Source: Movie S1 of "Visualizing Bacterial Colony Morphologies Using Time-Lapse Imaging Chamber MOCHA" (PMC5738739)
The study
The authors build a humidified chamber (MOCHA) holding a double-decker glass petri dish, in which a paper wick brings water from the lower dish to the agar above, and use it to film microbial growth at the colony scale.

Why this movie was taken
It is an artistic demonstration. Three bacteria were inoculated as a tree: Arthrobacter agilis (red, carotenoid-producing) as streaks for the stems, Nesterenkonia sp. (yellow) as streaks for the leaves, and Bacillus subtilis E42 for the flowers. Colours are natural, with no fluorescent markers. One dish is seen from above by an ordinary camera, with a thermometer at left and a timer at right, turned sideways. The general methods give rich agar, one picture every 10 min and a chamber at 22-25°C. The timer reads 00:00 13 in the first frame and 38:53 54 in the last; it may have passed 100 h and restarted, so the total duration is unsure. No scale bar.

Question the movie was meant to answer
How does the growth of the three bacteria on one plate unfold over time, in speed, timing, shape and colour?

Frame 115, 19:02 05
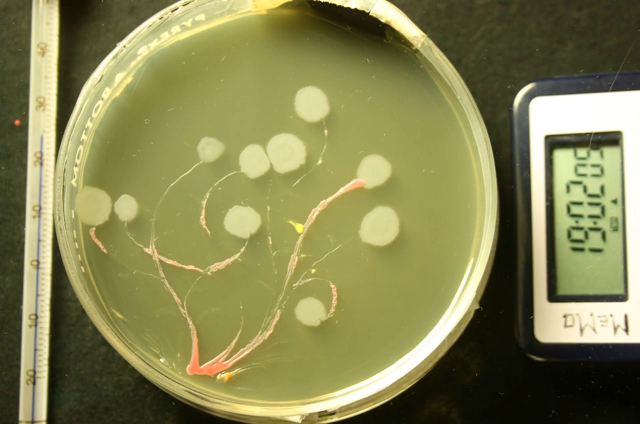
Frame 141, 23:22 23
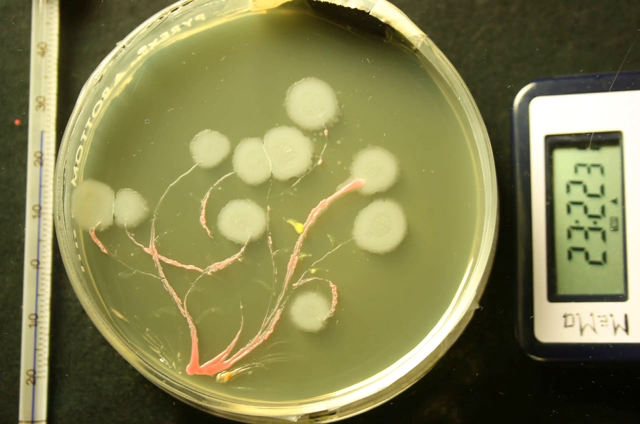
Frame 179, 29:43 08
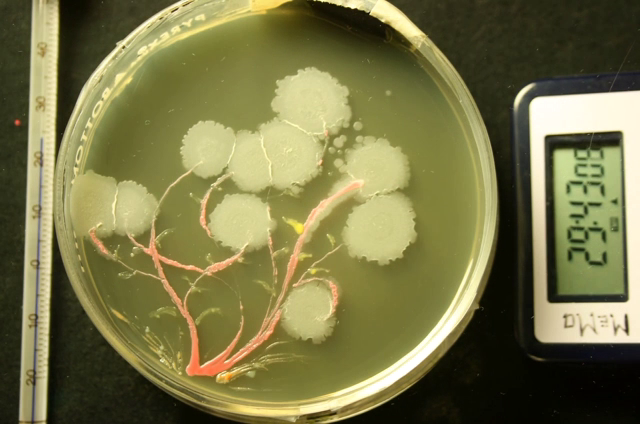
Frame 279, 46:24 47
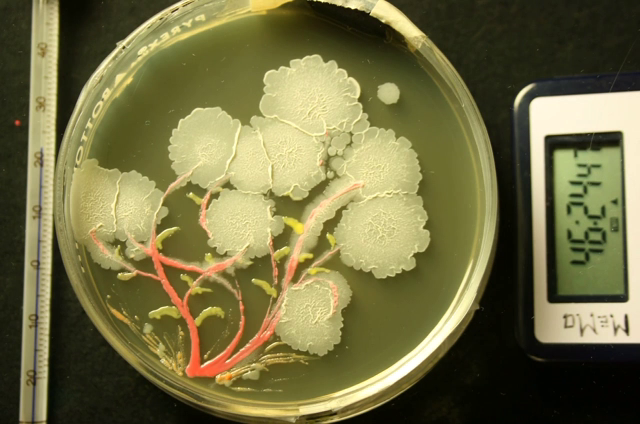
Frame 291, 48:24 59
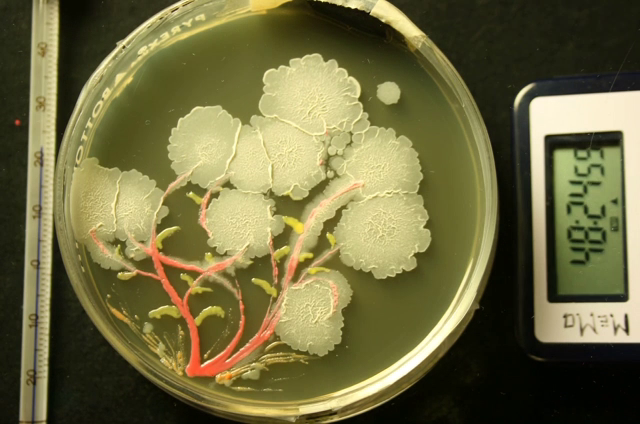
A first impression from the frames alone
A pale film runs along the red stem well ahead of the flower it joins, then gains a lobed B. subtilis-like edge. Seen: a pale margin starts where the flower meets the stem at about 23 h. It lines much of the stem by 25-28 h while the flower's own front on bare agar is far behind. By 39-48 h it has a lobed edge like the flowers'. Established: B. subtilis surfactants can draw liquid along wet corners and edges, and colonies can slide or swarm. Inference: the A. agilis streak may act as a wet track or food source that carries B. subtilis across the plate. Cells smeared along the streak at inoculation would look similar.

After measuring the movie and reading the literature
Pale film beside red stem was probably pre-seeded
On one painted red stem, a pale Bacillus-like border shows up ahead of the white flower it touches, but it surfaces along the stem almost at once, while stray colonies are appearing on bare agar, so it more likely grew from cells left there earlier than from a front travelling out of the flower; the movie cannot prove which.

What cannot be tested comes first: no cells are labelled, nothing was sampled, and I found no painting order in the paper. The cause of the film is therefore inferred.

What is seen: in this one painted plate a red A. agilis stem ends against a B. subtilis flower. A pale film surfaces on the stem's lower side at about 23-24 h, widens at roughly 1 px/h and becomes lobed like the flowers. The first reader proposed that the stem carries Bacillus outward and named simultaneous emergence as a refutation.

I straightened the stem and timed the brightening just outside its original edge. Over 54 px, onset did not get later away from the flower: -0.11 to +0.02 frames/px in 18 of 18 settings on this 1 stem. The same detector followed the flower's own edge at 1.4-3.4 frames/px, so it can see a front. On the upper side a distinct bump appears before the gap to the flower closes.

Three facts favour cells already lying there. Of 8 satellite spots tested, 7 became detectable at frames 129-151, the film's own window, and all 7 lay at least 12 px from red streak. A raised seam forms where film and flower meet, as between separate flowers; sibling B. subtilis colonies are known to abut rather than mix. And only 1 of 9 stem-flower pairs shows such an early film, though some made contact late.

Against this: when two other branches were remeasured from their own edges, the later films did spread progressively, at 0.7-3.0 frames/px on branch A and 1.1-2.1 on the outer part of H in 3 of 4 settings. That corrects my first, cruder measurement. So spread along streaks does occur on this plate after about 38 h, at about the pace of the flower's edge; on H, however, it begins mid-stem rather than at the flower. Satellites show stray cells, not when they arrived.

I put cross-seeding during painting at about 70%, and fast unseen spread along this stem at about 15%. The latter has precedent: after contact, B. subtilis rings and engulfs B. simplex and slides around S. epidermidis, and the source paper notes Bacillus surrounding Serratia in Movie S2. One isolated A. agilis patch in Movie S9 has no pale rim.

The paper does not report the film; Figs 1, 2 and S1 do not show its onset. The observation stands in part; transport along this stem is not supported, nor fully excluded.

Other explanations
A. Fast invisible spread along the wet stem edge, then growth in place (surviving form of the first reader's idea): about 15%. For: flower and stem tip are together from about 8-9 h; B. subtilis can ring a touched neighbour within hours; progressive late films on A and outer H. Against: satellites off the streak in the same window, separate bump, seam, 1 of 9 pairs. On H, film starts mid-stem, not at the flower.
B. Swarmers or splash spreading over agar after the flowers grew, seeding satellites and film together: about 8%. Not separated from cross-seeding by any test here.
C. Visible front from the flower along this stem: under 3%.
D. Margin made by A. agilis itself: about 3%. Against: none on 1 of 1 isolated patch in S9; lobed, wrinkled edge like the flowers. Medium of S9 may differ.
E. Optical artefact: about 1%; fog comes later than onset.

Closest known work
Nearest opened: PMC5515258. Within hours of contact a thin B. subtilis ring forms around a B. simplex colony, thickens and engulfs it; needs flagella, not swarming. Same: thin pale rim beside a touched neighbour that thickens. Differs: labelled cells and mutants there; here no visible front, plus satellites and a seam. What is left as new: at most the A. agilis partner and a line-shaped neighbour, both untested.
PMC7413532 (opened): B. subtilis slides toward and engulfs S. epidermidis over 48-72 h.
PMC8522905 (opened): sibling B. subtilis colonies that look merged abut and stay separate; relevant to the seam.
PMC5738739 (opened): Bacillus surrounds Serratia in S2.
Abstract only: PMC7574024 (B. subtilis along fungal mycelia), PMC4672918, PMC5821984 (mobilised B. subtilis near Streptomyces). One query naming Arthrobacter gave no matching study.

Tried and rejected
Kymographs at fixed distance from the drawn centreline suggested the film starts mid-stem and fills toward the flower last; much of that came from the stem's edge lying at varying offsets, so it was redone from the stem's own edge. The first branch measurement had the same flaw: it made branch A look simultaneous; the edge-corrected run shows progression, and the claim was dropped. Onsets at 175-205 rejected as fog. Stem redness not decisive. Spot (385,125) not detected. The 9-pair count and Movie S2 are by eye. Branch onsets are noisy because leaves cross the strip.

